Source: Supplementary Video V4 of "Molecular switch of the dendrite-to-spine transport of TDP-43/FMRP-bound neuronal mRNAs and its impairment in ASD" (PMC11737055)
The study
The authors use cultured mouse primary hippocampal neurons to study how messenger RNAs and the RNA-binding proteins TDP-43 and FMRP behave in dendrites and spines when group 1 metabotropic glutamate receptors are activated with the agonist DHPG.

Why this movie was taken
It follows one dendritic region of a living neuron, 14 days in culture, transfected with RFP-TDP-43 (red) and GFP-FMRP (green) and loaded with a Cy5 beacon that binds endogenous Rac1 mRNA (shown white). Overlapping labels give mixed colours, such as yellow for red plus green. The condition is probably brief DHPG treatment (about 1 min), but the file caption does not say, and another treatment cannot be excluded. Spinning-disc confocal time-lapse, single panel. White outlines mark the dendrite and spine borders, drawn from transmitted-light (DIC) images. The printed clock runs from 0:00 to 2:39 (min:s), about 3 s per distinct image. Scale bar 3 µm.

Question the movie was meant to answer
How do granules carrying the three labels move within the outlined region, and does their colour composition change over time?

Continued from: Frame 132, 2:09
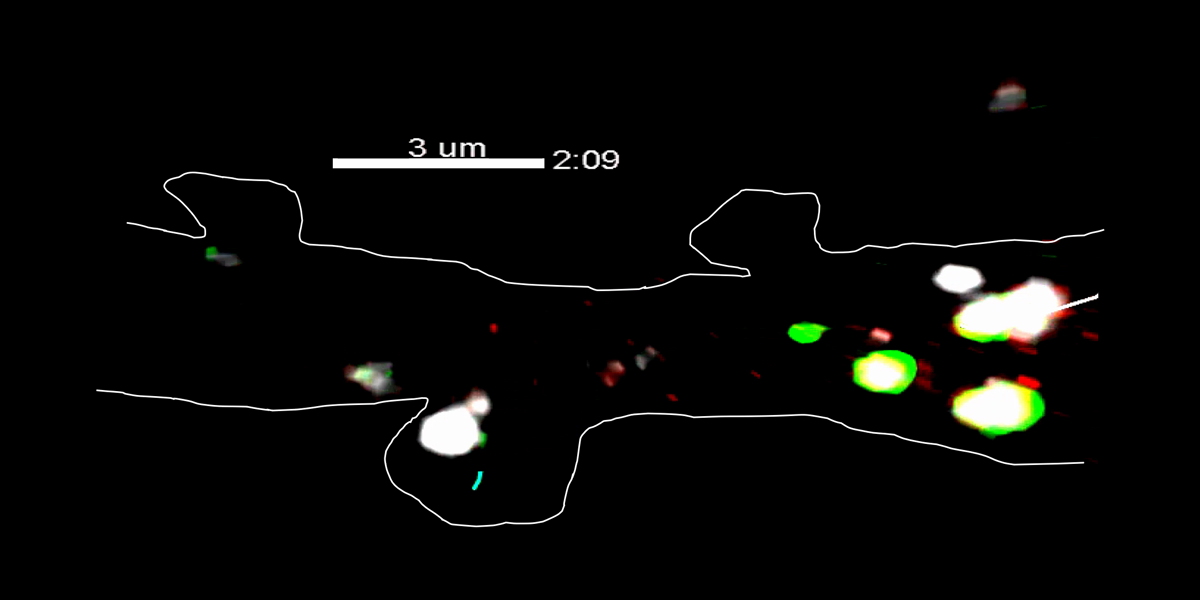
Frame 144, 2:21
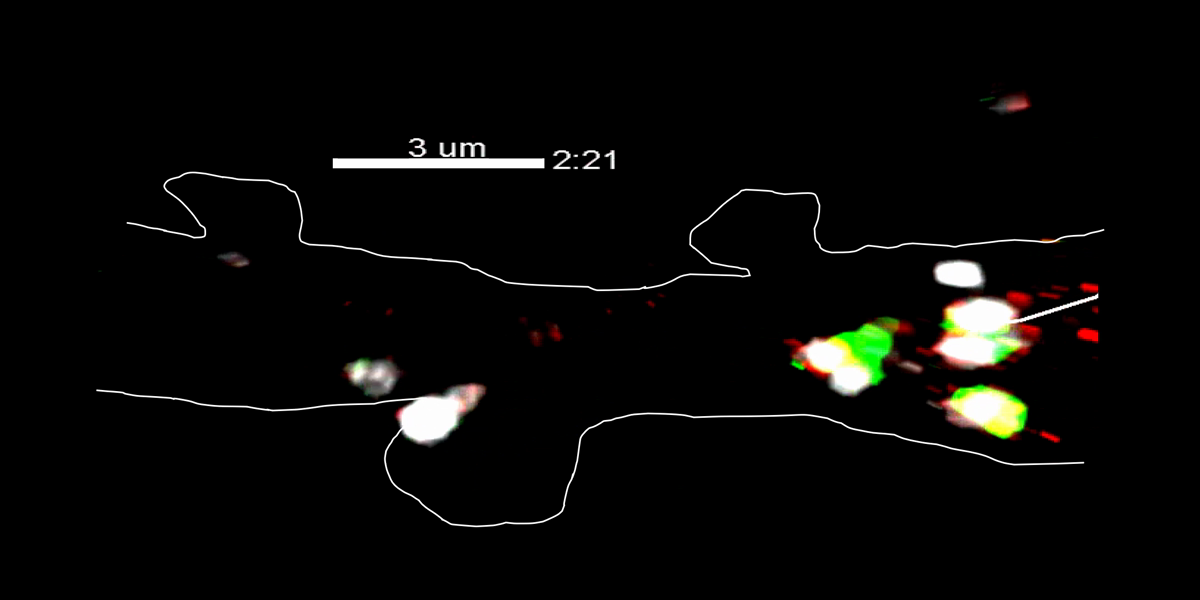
The dendrite is regrouping its cargo. A Rac1-rich body appears between the middle and lower large granules at 2:12. The lower granule's Rac1 core, enlarged since 2:06, shrinks back to about its earlier size by 2:18, so the body was more likely a separate particle passing over it than cargo handed over by it. By 2:15 the middle granule is elongated with two cores, and it still carries an extra Rac1 lobe at 2:21.

The middle granule then reverses and runs about 1 µm toward the lower spine. The FMRP-only granule approaches it until 2:15 and is no longer separate by 2:18, while an FMRP-rich lobe bulges from the group. FMRP's separation from Rac1 mRNA may therefore be reversible, although clustering is not fusion.

The upper pair compacts by 2:18 yet shows two differently oriented lobes by 2:21, so its members probably pivot in contact.

At the lower spine, the Rac1 granule slips another 0.35 µm to the neck's edge and straddles its border, with the small Rac1- and TDP-43-bearing particle still alongside. Exit looks possible but is not complete.

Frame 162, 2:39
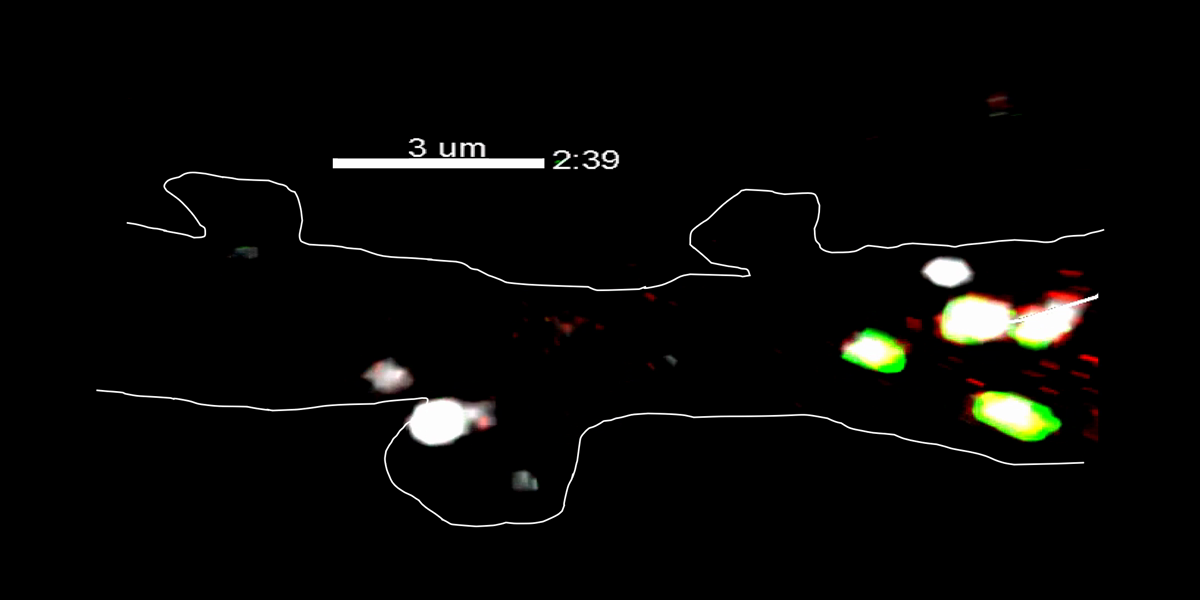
The lower spine probably gains a small mRNA particle while holding its large granule at the mouth. The small Rac1-bearing particle first appears at 2:27 just outside the drawn border by the far side of the neck, with no visible approach along the shaft. It follows that border to 2:33, when it shows TDP-43 with an FMRP speck beside it, then moves about 0.95 µm into the head by 2:36 and stays, almost beacon-only. This fits delivery, but an imprecise outline, or a different particle coming into focus, cannot be excluded. The large granule shifts inward until 2:30, then partly back without exiting; its small companion swings around it but remains in contact, so docking is plausible.

The middle granule loses its extra Rac1 lobe and FMRP bulge by 2:27, so my suggested regrouping was brief. An FMRP patch appears between the middle granule and the upper pair at 2:24, abuts the pair by 2:27 and has shrunk to a sliver by 2:33, though some FMRP edge shows there again at 2:36. Transfer is possible, but overlap could hide it.

The pair separates by 2:39, ruling out complete fusion. Over the movie, granules travel and meet partners, but lasting composition change remains unproven.

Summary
Dendrites store mRNA in protein-containing granules and, as known from other work, move them with motors and restrain translation until synapses need protein. Here, granules carrying Rac1 mRNA, TDP-43 and FMRP alternate between pauses and runs averaging about 0.15-0.4 µm/s over 3 s intervals. One leaves the lower spine's mouth at 0:03-0:06 and shuttles along the shaft. The large Rac1 body from the central cluster stays there until 0:54, then travels about 3 µm and enters the same spine by 1:06. It slows sharply, consistent with confinement, then slips back to the neck edge from about 2:00 without fully exiting. A small Rac1-bearing particle appears in the head at 2:36. Alternating confined and moving phases are also known for other dendritic mRNAs followed with beacons (PMC8020670).

Granules repeatedly touch and separate, so contact rarely, if ever, means fusion. Visible FMRP declines across the whole field while TDP-43 signal holds steady, so much of the apparent FMRP loss is probably fading of the GFP tag. Motors, tethers and local Rac1 synthesis are inferences; only the labelled cargo is visible.

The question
The movie answers the motion part clearly for the larger granules: they move in steps, reverse, pause, and enter or leave one spine (0:03-0:06, 0:54-1:06). The later small entry (2:33-2:36) is probable. It answers the composition part only partly. Colour does change: FMRP-only area falls by roughly 80% from 0:00 to 2:39, half of it in the first 12 s, while TDP-43-only area increases from very little. Isolated GFP patches fade similarly, without loss of the partner signal, in another two-protein movie of the study, so this trend cannot be read as FMRP leaving its mRNA. The travelling Rac1 granule had almost no FMRP rim before its run, and a patch left behind at 0:54-0:57 may only have touched it. FMRP on the granule that left the spine flickers throughout. The best case for separation is the FMRP-rich particle that parts from a small Rac1-bearing one at 1:39-1:54, because there FMRP is what remains bright. Saturation, focus, fading and sequential recording prevent a firm measure of lasting exchange, and without a confirmed treatment or a control none of this can be attributed to DHPG.

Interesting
1. The lower spine both releases and receives Rac1 granules, whereas no granule clearly enters the other two heads. It may be tagged or simply better placed. Confidence is low, with one receiving spine. Glutamate uncaging at chosen spines, with many granules tracked, would test this.

2. By 2:39, Rac1 cargo around the lower spine shows little FMRP, while large shaft granules still show it. This need not be local release: the lower large granule loses roughly 60% of its FMRP-only rim too, and the large granule in the spine shows neither protein's rim. Fading hides weak signal first and spares saturated granules. Real release remains plausible, since FMRP leaves dendritic granules with a half-time near 100 s without stimulation and faster with DHPG (PMC5823917). Confidence that the spine is special is low. Unsaturated, simultaneous imaging with a fading control, such as photoconverted FMRP, plus a nascent-translation reporter, would test it.

3. One compact beacon-only body in the shaft stays within about 0.7 µm of where it started and never gains a lasting protein rim. It could be a different Rac1 store or beacon trapped in a lysosome. Confidence in its stability is high, in its identity low. A scrambled beacon, a lysosome marker and Rac1 FISH would distinguish these.

